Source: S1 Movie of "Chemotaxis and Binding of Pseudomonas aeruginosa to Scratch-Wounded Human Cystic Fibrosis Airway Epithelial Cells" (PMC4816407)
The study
The authors image live P. aeruginosa over confluent layers of CFBE41o- cells, a human cystic fibrosis bronchial epithelial line grown on coverglass, scratch the layer with a needle, and test which bacterial and host factors affect how the two interact.

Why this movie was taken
It is the basic recording, with wild-type bacteria (PAO1 expressing GFP, about 2 per cell, in Ringer solution). Single panel, DIC (grey) overlaid with confocal fluorescence. Green: bacteria. Blue: fura-2 loaded into the epithelial cells, marking intact cells; as excited here (405 nm), it dims when cell calcium rises and is lost if a cell leaks. Red: propidium iodide, which stains nuclei of dead or damaged cells. 20x objective, focused about 2-5 µm above the cell layer; colours taken one after another. One image every 20 s, about 30 min in total; the needle scratch is made in the field of view about 5 min in. No clock or scale bar is visible in the frames supplied.

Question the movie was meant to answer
How are the bacteria distributed and how do they move before and after the scratch, and what happens to the epithelial cells?

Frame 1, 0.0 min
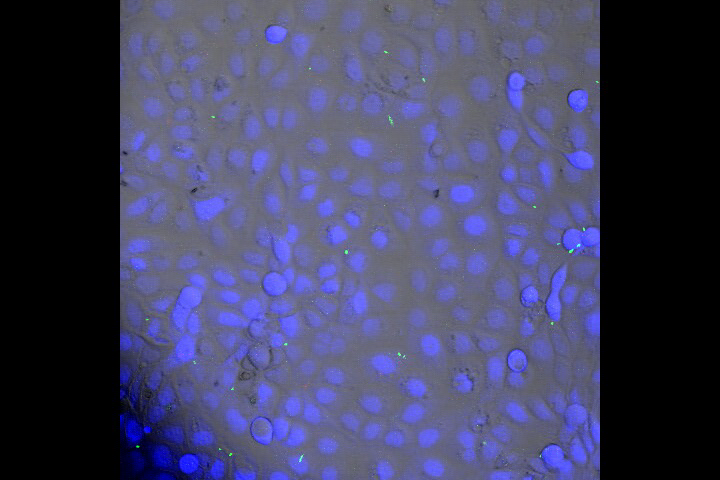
The CFBE41o- cells form a confluent airway epithelial sheet, a barrier whose tight junctions normally keep *P. aeruginosa* on the apical side, away from basolateral membranes and matrix. PAO1 swims with a single polar flagellum, steers by chemotaxis, and can attach with type IV pili; once in contact with a host cell it can inject type III toxins. The scratch will kill or tear some cells, spill their contents and expose matrix and cell edges, so it tests whether bacteria respond to injury and whether the surviving cells then suffer.

For now the layer is largely intact. Nearly all cells retain fura-2, so their membranes are sealed, and no nucleus clearly stains with propidium iodide. Brightness varies between cells, which could reflect dye loading, thickness or focus as much as calcium. A few rounded cells sit proud of the sheet, perhaps dividing or being extruded, yet most still hold dye.

Only some two dozen bacteria or small groups are visible, far fewer than two per cell, so most are probably swimming above this thin focal plane. They are scattered, apart from a few beside a pair of rounded cells, a possible early preference for cells leaving the sheet. Some appear as broken streaks, suggesting they swam during the scan.

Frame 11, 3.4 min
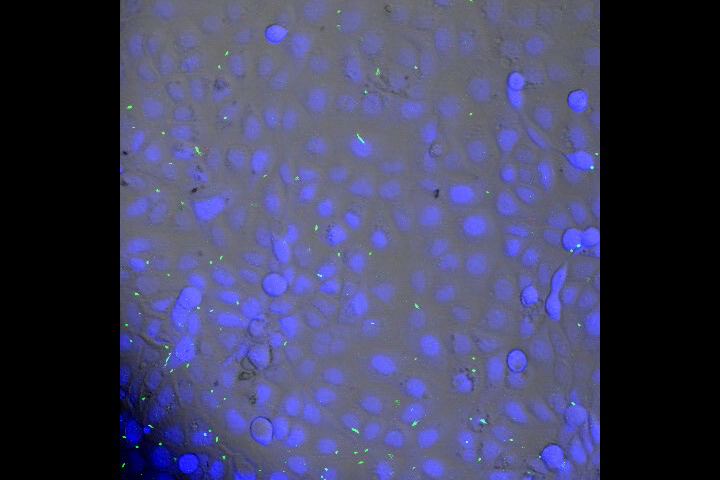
More bacteria are reaching the thin layer just above the epithelium, with the visible count rising roughly threefold in 3.4 min. Division is far too slow to explain this, so they are probably swimming or mixing down from the fluid above; in other systems, hydrodynamic effects then keep swimmers near surfaces. Almost none keep their positions between images and several appear as broken streaks, so most are still swimming rather than attached.

They spread over the whole sheet, somewhat more densely toward its lower left, perhaps because of uneven mixing. The group at the edge of one elongated cell there appears only at the end, so it may be passing. At the pair of rounded cells, a few bacteria recur through the interval, suggesting local attachment, but their number does not grow.

The epithelial cells hold their shape and fura-2, and no nucleus takes up propidium iodide. More bacterial visits alone have caused no visible leak or sustained calcium rise so far.

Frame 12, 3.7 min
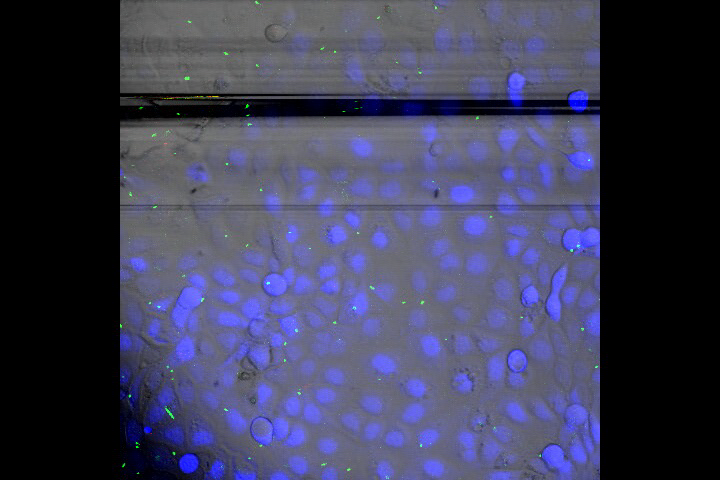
The needle has now injured the sheet, and the epithelium responds before the bacteria do. Across much of the upper left, cells lose most of their fura-2 signal within one 20 s interval, while those farther right and below mostly keep it. Some were probably torn and leaked dye. Others remain in place but dim, such as the rounded cell near the top and the large polygonal cell, so leak or a steep calcium rise could explain them. In other epithelia, calcium enters wounded cells and spreads to neighbours through released ATP and gap junctions. Recovery of fura-2 would point to calcium, permanent loss to leak; needle pressure shifting focus may add to the dimming.

No nuclei clearly stain with propidium iodide yet; entry and DNA binding may need longer.

The bacteria remain scattered, with no gathering at the injured cells. A few persist at the rounded pair far from the scratch, supporting attachment there.

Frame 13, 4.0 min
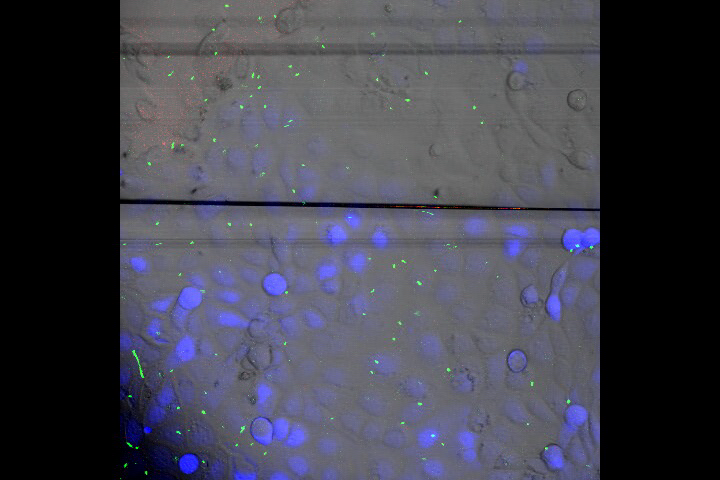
The injury signal has now crossed the whole epithelium. At 3.7 min only cells near the first contact had dimmed; 20 s later about four in five cells of the remaining sheet have dropped well below their resting fura-2 signal, typically to about a third, out to the far corners. Cells far beyond the needle and its narrow shadow dim as much, so shading cannot explain this. A spreading calcium rise fits. In scraped lung A549 sheets such a wave needs ATP from injured cells and not gap junctions (PMC2857883), though in corneal epithelium neither was needed (PMC11023258), so the messenger here is a guess. Roughly one cell in eight stays bright, including the rounded pair and several cells at the lower left; some of the brightest sit near the display ceiling, which could hide a small fall.

Across the top, the needle is tearing a band of cells away. Their outlines still show because the channels are recorded one after another; where the dye is absent, the cells had probably been removed by the time it was scanned, so its absence there need not mean leak.

At the upper left, propidium iodide gives a diffuse haze, the first sign of ruptured cells, probably dye binding nucleic acids they released. Beside it, cells still hold weak fura-2 and so are not fully emptied.

Bacteria are slightly more numerous near this torn area. Stirring by the needle could explain that as well as chemotaxis, so attraction is not yet established.

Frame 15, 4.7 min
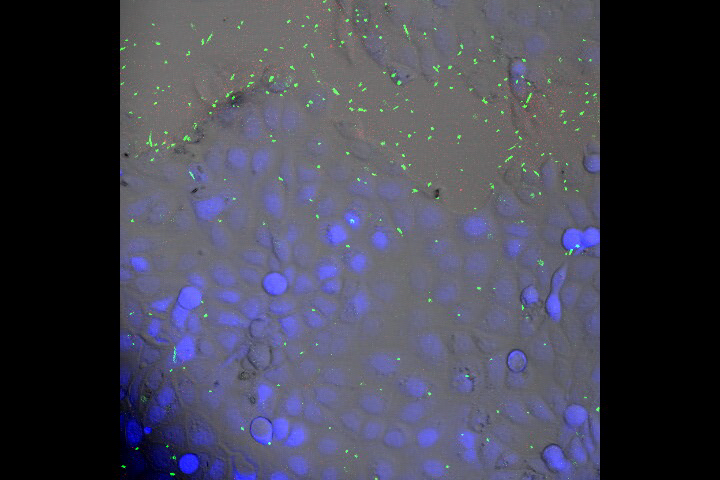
The bacteria are now gathering in the wound. By 4.4 min the needle has left and a band of epithelium is gone, and the gap holds only a scattering of bacteria. By 4.7 min it is about six times as densely occupied as the intact sheet, especially along its torn edges, while numbers over the sheet hardly rise. This contrast argues against uniform mixing. PAO1 swims fast enough to cross this distance in 20 s, so chemotaxis toward released cell contents is plausible, but needle-driven flow is not excluded. Many appear as streaks or move between images, so most are probably still swimming; small clusters at the left torn edge may be attaching.

The surviving sheet is only beginning to regain fura-2: a typical cell is at about half its resting signal at 4.4 min and 0.6 at 4.7 min, and cells beside the wound lag at about a third. The needle and its shadow are gone, so this is neither shading nor, in cells that recover, leak; it fits a calcium rise that is slowly being cleared. The polygonal cell, the first large one to dim, is already brightening. Near the top right one rounded cell is gone, evidently torn away, while a rounded and elongated pair beside it appears to remain, shifted and weakly filled with dye.

Propidium iodide haze now borders the wound's right side too, marking damaged cells and probably spilled nucleic acid.

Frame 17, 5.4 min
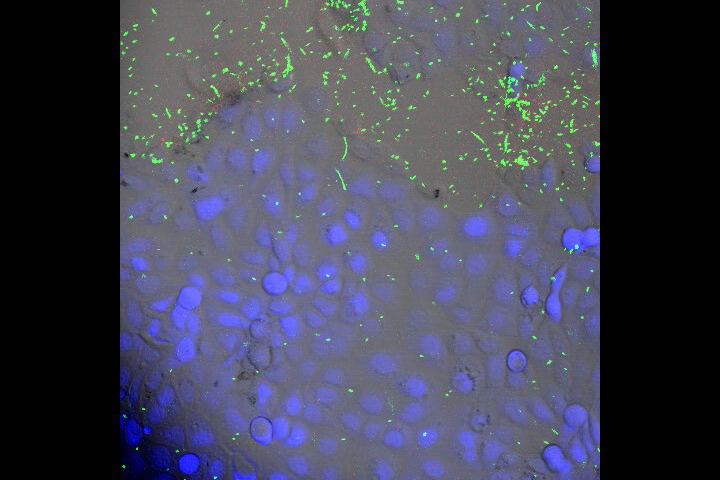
The bacteria keep accumulating across the wound and fastest at particular damaged places. Between 5.1 and 5.4 min they increase over the bare floor only slightly, but roughly double around the torn cells at the right margin and at the upper edge, and build along the left edge. The right-hand group overlaps the propidium iodide haze, so spilled cell contents or exposed cell surfaces are more likely targets than bare substrate alone. Such focusing after the needle has gone weakens the flow explanation and favours chemotaxis, though residual flow and trapping by sticky debris remain possible. Streaks show that many still swim. The right-edge groups recur and grow, so swimmers are being held there or some bacteria are attaching.

The intact sheet stays sparsely visited, and the rounded pair gains no comparable crowd. Its cells are midway through recovery: typical fura-2 rises from about 0.6 of the resting signal at 4.7 min to nearly 0.8, while cells bordering the wound reach only half, as expected if calcium rose most, or is cleared most slowly, next to the injury. A cell touching the right-hand crowd regains its dye, so contact has not yet visibly breached it. Propidium iodide strengthens in debris at the left edge, but no clearly stained nuclei appear.

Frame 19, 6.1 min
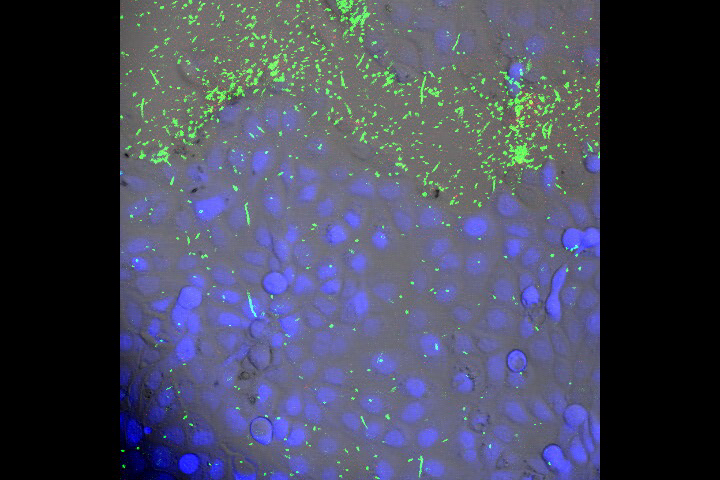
Recruitment to the wound is accelerating, with bacteria in the gap roughly doubling in 40 s. Division cannot explain this, so swimmers must be arriving from the fluid above and around. The rise continues more than a minute after the stripping, which favours chemotaxis toward material still leaking from damaged cells over leftover needle flow. Visits to the intact sheet about double as well, yet it remains some twelve times sparser than the gap, so the near-surface swimmers there may be travellers toward the wound.

Focusing is now clearer at the torn cells. A loose group at the right margin tightens by 5.7 min and is a dense knot by 6.1 min, probably bacteria attaching to debris or exposed cell surfaces, though swimmers held in a steep local gradient could look similar. The left torn edge also crowds steadily, nearly doubling over the same 40 s.

The calcium transient is ending in most of the sheet: typical fura-2 climbs from nearly 0.8 to above 0.9 of its resting signal, including in the cell beneath the right-hand crowd. Cells bordering the wound are still only about two-thirds recovered. They regain dye signal while bacteria crowd beside them, so bacterial crowding has not yet visibly breached them. Propidium iodide still marks debris rather than distinct nuclei.

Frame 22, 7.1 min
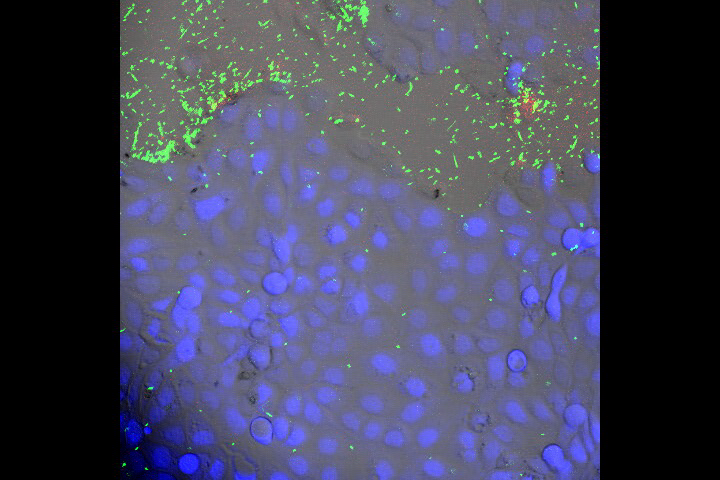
The bacteria are leaving the open wound floor and holding on mainly at damaged cell edges. Over this minute the centre and right of the gap thin steadily, and visits to the intact sheet also become fewer. The loss is therefore not just a shift from floor to edges: many swimmers have probably moved above the focal plane or out of view, perhaps because the first pulse of soluble attractant is dispersing. A small focus shift could contribute.

The dense knot at the right margin spreads out by 6.4 min and is almost gone by 7.1 min, so it was mostly swimmers held briefly, not the attachment I suggested. By contrast, bacteria line the left torn edge more tightly, and the upper-edge cluster persists, making attachment or a lasting local source more likely there.

The sheet's calcium transient is over: nearly all cells away from the wound are back above 0.9 of their resting fura-2 signal, some three minutes after it fell, while those bordering the wound reach about 0.8. Full recovery with crowds nearby argues against early bacterial damage to these neighbours. Propidium iodide strengthens at the left edge and in the right-hand debris, probably from dye reaching nucleic acids in needle-killed cells.

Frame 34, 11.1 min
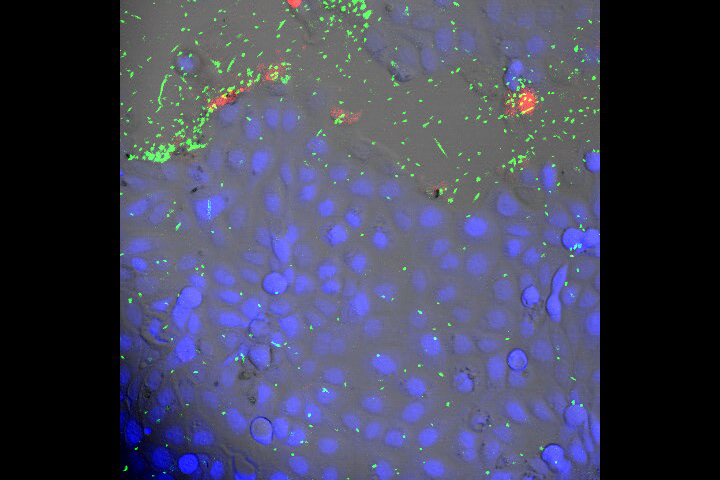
Bacterial attraction is narrowing to lasting sites of cell damage while the wider wave fades. Swimmers over the bare gap keep thinning until about 9.1 min, with only a partial return. The left torn edge also loses about half its crowd by then, but it stays several times denser than the gap and refills by 11.1 min, and bacteria there keep their places between images far more often than those over the gap. That fits a core attached to exposed cell edges or debris, with exchanging swimmers held by a slow local leak of attractant. From 9.8 min visits to the intact sheet rise again without crowding any cell, probably because a weakening gradient lets swimmers disperse.

Propidium iodide now condenses from haze into compact bodies, one at the right margin and one at the top of the gap by 7.8 min, probably nuclei of dead cells. At the right margin, haze preceded the local bacterial crowd, so needle damage explains this death better than toxins.

The isolated rounded cell in the gap gradually regains fura-2 signal, suggesting a sealed membrane and falling calcium, or settling into focus. Cells behind the crowded left edge also keep their dye, so bacterial killing is still not visible.

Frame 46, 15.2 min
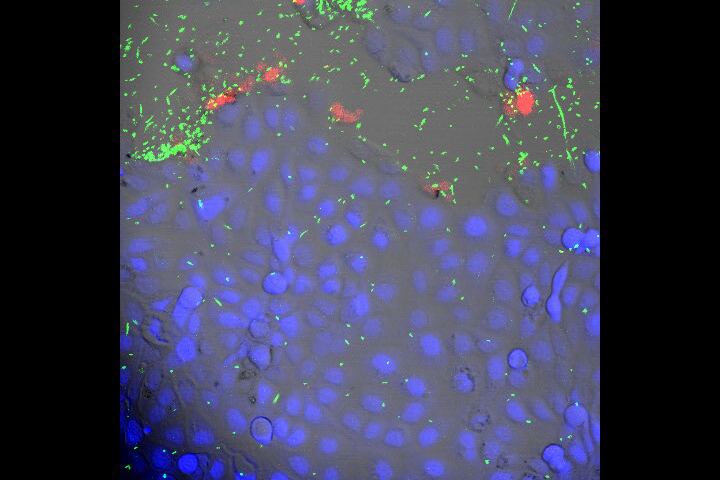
The bacteria have settled into a steady uneven pattern: a persistent crowd on certain torn edges, with swimmers exchanging around it. The left-edge crowd alternates between a tight band and a looser cloud without clear net growth, while its dense core stays put. This suggests attached cells plus swimmers held by a local attractant leak. The upper-edge cluster also persists, over an area with little fura-2. Elsewhere in the gap, bacteria shift between images and some leave long streaks, so swimming remains vigorous. The intact sheet stays sparsely visited.

Propidium iodide becomes stronger and more solid at the right margin and in smaller patches along the edge, as dye probably keeps reaching nucleic acid in needle-killed cells. Yet bacteria thin around the brightest bodies and stay densest where staining is faint. Exposed membranes or matrix may therefore hold them better than dead nuclei do.

Cells behind the left crowd keep their fura-2, and no nucleus within the sheet stains. About ten minutes of crowding has therefore not visibly breached these neighbours.

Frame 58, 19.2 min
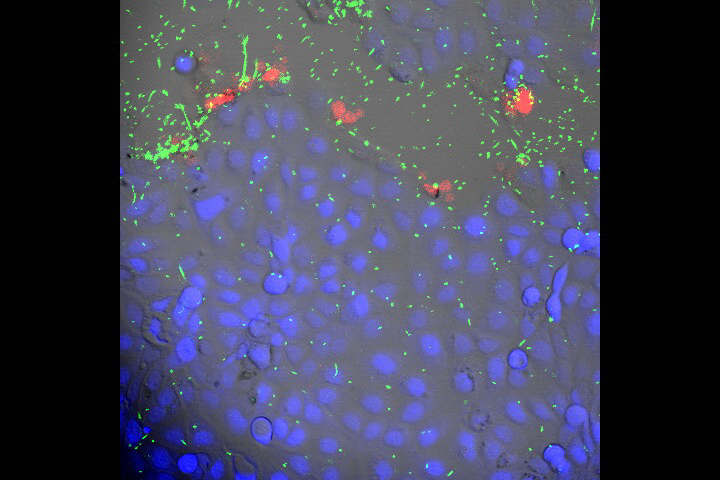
Swimmers at the wound ebb and then return, while the held groups change little. Bacteria over the open gap thin until about 17 min and recover by 18.9-19.2 min, and visits to the intact sheet follow the same course. Because both move together, the supply of swimmers near the cells is probably fluctuating, rather than a new source opening. The left torn edge keeps its dense core without net growth while its outer cloud loosens and refills, as expected of attached cells exchanging with swimmers.

Around the propidium iodide-stained dead cell at the right margin bacteria do not build up; they remain far fewer than in the early crowd. Those on its surface keep their places between images more often than bacteria over the gap, so a small group is probably attached. Lower on the same margin, beside a torn cell that begins to stain faintly, a cluster swells at 18.2-19.2 min, but its members keep changing.

From about 15.5 min propidium iodide also appears at the edge of the view, beside a fura-2-filled cell in the strip of epithelium across the gap. No bacterial crowd sits there, so a slow leak from needle injury is likelier than bacterial killing, though one cut-off site cannot settle it.

The rounded cell in the gap brightens in fura-2 and gathers no lasting crowd. Cells behind the left crowd still keep fura-2 and exclude propidium iodide.

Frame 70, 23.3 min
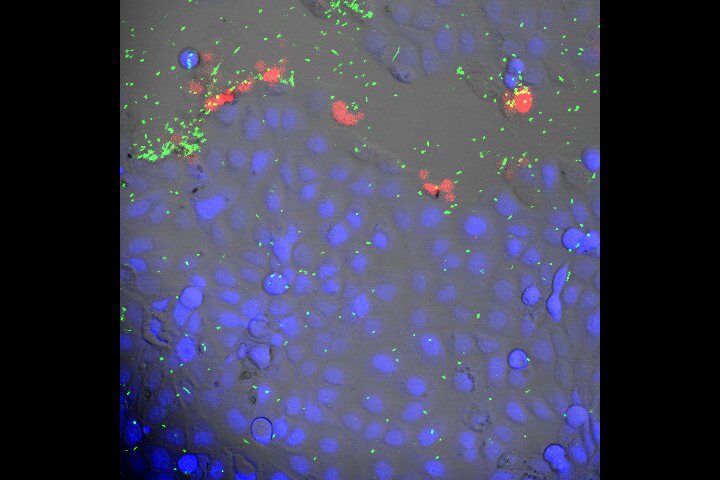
The swimming population around the wound is thinning, while bacteria held at damaged cells largely remain. From about 20.6 min swimmers become sparser over the bare gap, and the outer cloud at the left edge shrinks. Visits to the sheet also fall after a brief rise at 19.9 min, so these bacteria have probably moved above the focal plane or away as the attractant fades, rather than resettled on intact cells. The left core persists but looks more open by 23.3 min, suggesting that some bacteria there were only loosely held. The upper-edge cluster and bacteria on the dead cell at the right margin stay, supporting attachment there.

Propidium iodide now outlines more rounded bodies within the left and lower-edge debris, probably nuclear fragments or swollen remnants of needle-killed cells, though slight refocusing could sharpen them.

A few bacteria repeatedly overlie the rounded cell in the gap without building a crowd, and it keeps fura-2. Cells behind the left crowd do too, so eighteen minutes of nearby bacteria have not visibly breached them.

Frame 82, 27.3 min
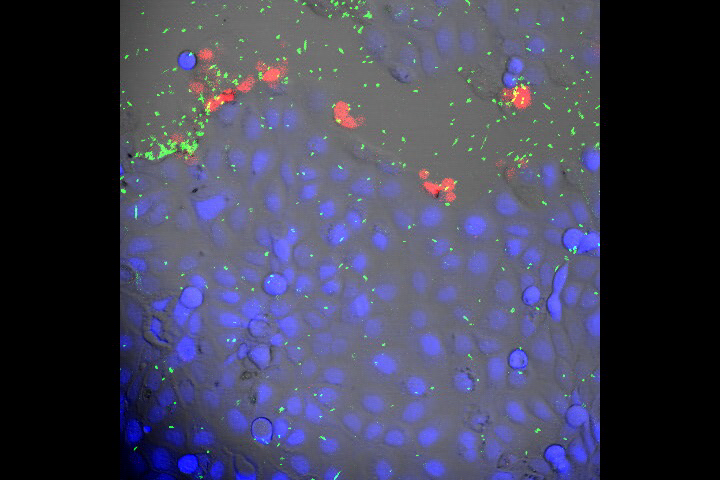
The wound is losing its lead over the intact sheet while its held core persists. Bacteria over the open gap stay near the low level reached at 23.3 min, fluctuating without a lasting recovery, while visits to the sheet rise to about 26.3 min before easing. The gap now holds only about four times the sheet's density, against about twenty times around 7 min, as expected if the attractant gradient is running down. At the left edge the outer cloud loosens and refills around a dense core, consistent with attached bacteria among exchanging swimmers. The upper-edge group thins early in this interval, so part of it was probably only loosely held.

The dead cell at the right margin keeps a roughly constant number of bacteria, which hold their places better than at any other wound site, supporting attachment of that small group. Its propidium iodide-stained body shrinks slightly and becomes less smoothly round, perhaps as the nuclear remnant decays or shifts. Staining meanwhile keeps strengthening in the debris along the left and lower edges.

The rounded cell in the gap moves slightly, suggesting loose anchorage, yet keeps fura-2 despite a few bacteria at its rim. Cells behind the left crowd also keep their dye and exclude propidium iodide, so about 22 minutes of crowding has caused no visible breach.

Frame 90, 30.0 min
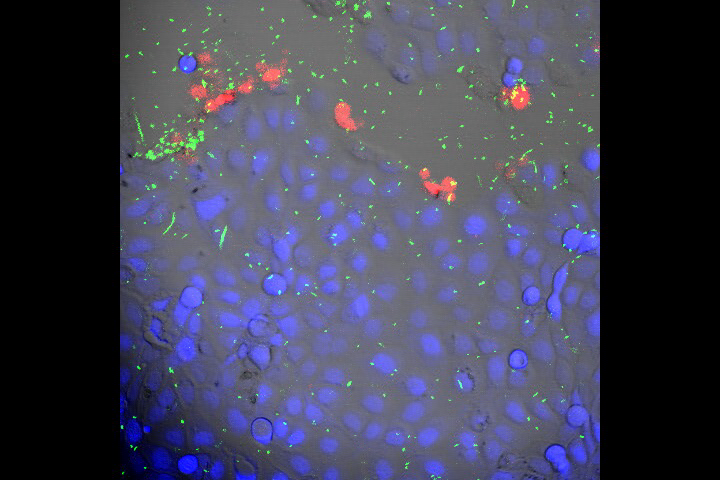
The wound keeps a weakened version of its pattern to the end: a core of bacteria stays on damaged cell edges while vigorous swimmers exchange around it. Over the open gap bacteria are now only about three times as dense as over the sheet, where visits have settled at roughly four times the level before the scratch, so the attraction that separated wound from sheet has largely faded. At the left torn edge the outer cloud loosens and refills with little net change, and the dense core holds, consistent with attached cells or a slow local attractant leak. Long streaks over the gap and sheet show that many bacteria still swim strongly. The upper-edge group stays small but steady.

Bacteria remain on the dead cell at the right margin. A few also dot propidium iodide-stained remnants at the lower edge in the last image; earlier visits there came and went, so this is not yet evidence of capture. Those remnants stain more strongly than before, as dye keeps reaching the nucleic acid of dead cells.

The rounded cell in the gap and the cells behind the left crowd keep fura-2 and exclude propidium iodide. Nearly 25 minutes of crowding has therefore caused no visible breach, though subtler injury or later killing remains possible.

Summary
A confluent CFBE41o- sheet offers swimming *P. aeruginosa* few lasting targets; injury creates them. From 0 to 3.4 min, scattered swimmers visit sealed, fura-2-filled cells and few stay. The needle injures the sheet from about 3.7 min. By 4.0 min about four in five cells of the surviving sheet have dimmed, typically to a third of their resting fura-2 signal. They are still at about 0.6 at 4.7 min, after the needle has left, and recover by 6-7 min, slowest beside the wound: a calcium transient, not shading or leak.

Bacteria gather in the gap by 4.7 min and roughly double there between 5.4 and 6.1 min, too fast for division. Chemotaxis toward leaked cell contents is the likeliest cause: in companion movies of this study, mutants lacking chemotaxis genes (ΔcheYZBAW) or the receptors PctA-C do not gather, while bacteria lacking pili still do. PctA senses most amino acids (PMC6974571). Open-gap density falls from about twenty times that of the sheet near 7 min to about seven times at 11-19 min and three times at the end, as if the attractant runs down. A core stays at the left torn edge while swimmers exchange around it, though its crowd shrinks by about a third after 15 min. Propidium iodide haze gives way to stained bodies from 7 min, which keep strengthening to 30.0 min, chiefly in places that lost fura-2 at the scratch.

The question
Before the scratch, bacteria are sparse, mobile and scattered, apart from a few at a rounded pair (0.0-3.4 min). Afterwards they concentrate in the wound, especially at torn edges, while many keep swimming (4.7-7.1 min), then the contrast weakens. The intact sheet gains scattered visits but no crowd. Neighbours recover fura-2 and exclude propidium iodide. Staining stays in or beside the wound, with one late site at the edge of the view (about 15.5 min) that has no crowd. Wound-edge nuclei also stain without a bacterial crowd in the ΔcheYZBAW movie, so the needle suffices to explain the death.

The movie answers distribution clearly, and movement and epithelial fate only partly. Images 20 s apart cannot track individual swimmers or prove chemotaxis or attachment, one thin plane misses bacteria above it, and 25 min may be too short for toxin killing.

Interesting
1. The calcium transient crosses the field within 20 s of the first local dimming, yet about one cell in eight, including the rounded pair, barely dims. Cells may differ in ATP sensitivity or coupling. Confidence is high for the transient, moderate for non-responders, because the brightest sit near the display ceiling. Ratiometric imaging with apyrase or gap-junction blockers would test it.

2. At the right-hand dead cell, bacteria fall by about two-thirds from the early crowd, while those left increasingly keep their places. A mobile crowd may be replaced by a few attached cells. Confidence is moderate, with one site. Faster imaging with membrane labels, DNase and pilus mutants could separate sticking from attraction.

3. A rounded cell inside the gap brightens in fura-2 and never draws a lasting crowd (about 11-30 min). A sealed membrane may neither leak attractant nor expose binding sites. Confidence is low to moderate, with one cell whose rounding or focus could also brighten it. Puncturing single cells by laser and comparing recruitment with intact neighbours would test it.

